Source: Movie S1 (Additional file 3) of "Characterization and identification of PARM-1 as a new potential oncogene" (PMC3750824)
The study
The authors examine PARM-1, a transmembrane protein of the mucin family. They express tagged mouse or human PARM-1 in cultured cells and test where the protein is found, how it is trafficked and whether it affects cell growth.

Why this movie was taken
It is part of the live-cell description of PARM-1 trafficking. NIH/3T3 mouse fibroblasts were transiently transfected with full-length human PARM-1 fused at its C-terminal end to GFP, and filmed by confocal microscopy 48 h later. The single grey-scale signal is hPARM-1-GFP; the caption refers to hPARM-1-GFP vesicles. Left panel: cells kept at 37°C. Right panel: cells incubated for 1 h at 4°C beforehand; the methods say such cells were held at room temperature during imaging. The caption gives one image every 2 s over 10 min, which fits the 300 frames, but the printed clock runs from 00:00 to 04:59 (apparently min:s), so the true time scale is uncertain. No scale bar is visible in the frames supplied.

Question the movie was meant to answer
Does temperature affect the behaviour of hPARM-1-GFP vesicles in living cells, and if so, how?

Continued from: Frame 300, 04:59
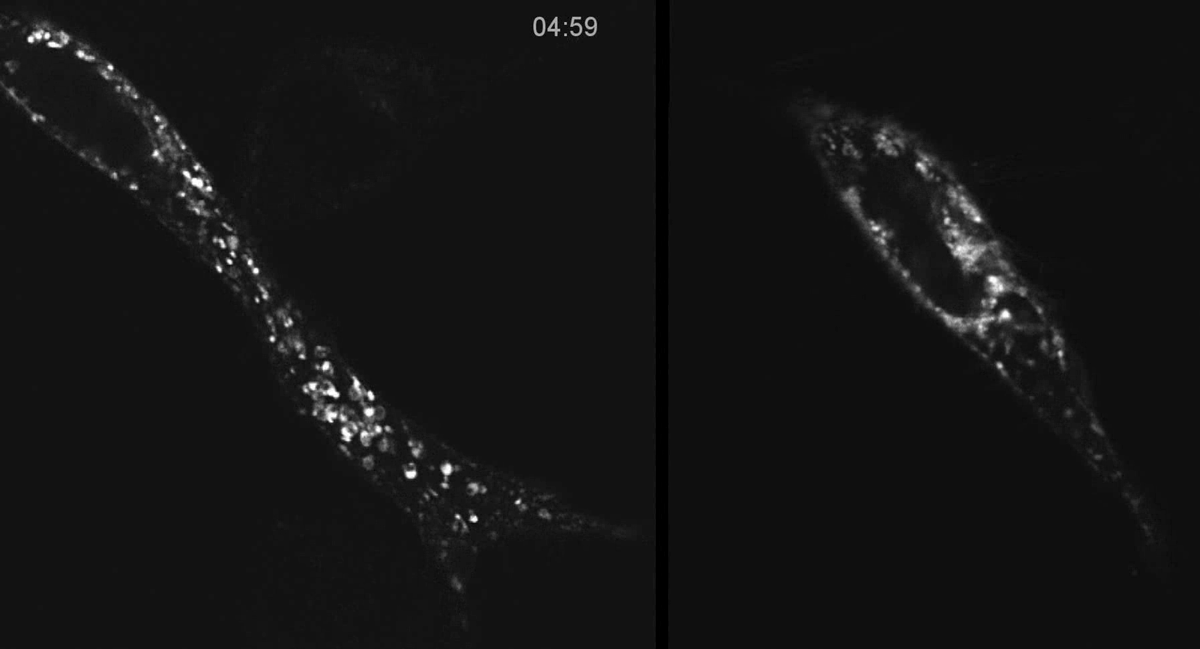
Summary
In these fibroblasts PARM-1 sits in the membranes of many compartments, shown by bright rims around dim centres on the larger vesicles, which are probably late endosomes or lysosomes. At 37°C the cell keeps these large vesicles almost parked while small carriers move between and around them in interrupted runs in both directions. In the lower branch a rod left a vesicle and ran out at 00:27–00:45, waited, and probably the same one came back at 01:18–01:28. Another carrier ran inward at 02:16–02:30 and turned outward again by 03:08, while at 02:32–02:42 one passed or met a parked punctum and ran into the distal branch. Puncta gathered near the branch end by 03:49 and spread into a file by 04:06. A streak shed its end punctum at about 02:19, and a rod slipped away from beside a vesicle at about 03:24; these look like detachment, but fission and fusion are not proven. Sudden changes at 01:58–02:00 and 04:07–04:08 were focus changes: a different depth was viewed from 02:00 to 04:06. The pre-chilled cell held its perinuclear compartments throughout, with slow or short movements in the tail. Motors on microtubules probably drive the runs, but neither is imaged.

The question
The movie answers partly. PARM-1 carriers make frequent directed runs at 37°C and only rare, short ones after chilling (01:17–01:22 and 03:34–03:46 in the tail). The overall pattern also changes less: over ten frames the fine pattern keeps a correlation of about 0.77–0.83 at 37°C and 0.89–0.95 in the pre-chilled cell, with no recovery during the movie. Cooling is therefore associated with restrained, not abolished, movement. In the companion movie of a nocodazole-treated cell the pattern is held as firmly (about 0.96), as expected if the warm runs need microtubules, though expression, focus and magnification may differ. The whole-cell jumps at 03:09–03:12 and 03:50–03:52 are registration. One cell per condition cannot exclude cell-to-cell differences, and the chilled cell was imaged at room temperature, so prior chilling and current temperature are not separated. The uncertain clock prevents speeds. Filming one cell before, during and after cooling would settle more.

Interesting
1. Large rimmed vesicles stay parked while small carriers move beside them; several returned in the same places at 04:08 after two minutes of clock time out of focus. Tethering, crowding or balanced motors could hold them. I am fairly sure of the difference, unsure of the cause. Test: track both classes with LAMP1 and EEA1 markers, and perturb microtubules or motors.

2. Carriers in the lower branch reverse repeatedly, one after a long wait in the distal branch (00:45–01:18). Opposing motors on one vesicle can do this without a regulator in vitro (PMC10662051). Confidence is fairly high for reversals, moderate for the identity of each carrier. Test: label microtubule plus ends, photoactivate single carriers and inhibit dynein.

3. In the pre-chilled cell a rounded, PARM-1-poor gap forms on the tail side of the perinuclear mass. It is recognisable by about 01:00, after a punctum creeping tailward has crossed its edge, darkens until about 02:45 and then persists to the end, bordered by signal. It could be a vacuole, a slow redistribution or a depth change. Confidence is low on its nature. Test: z-stacks with transmitted light and a fluid-phase dextran.

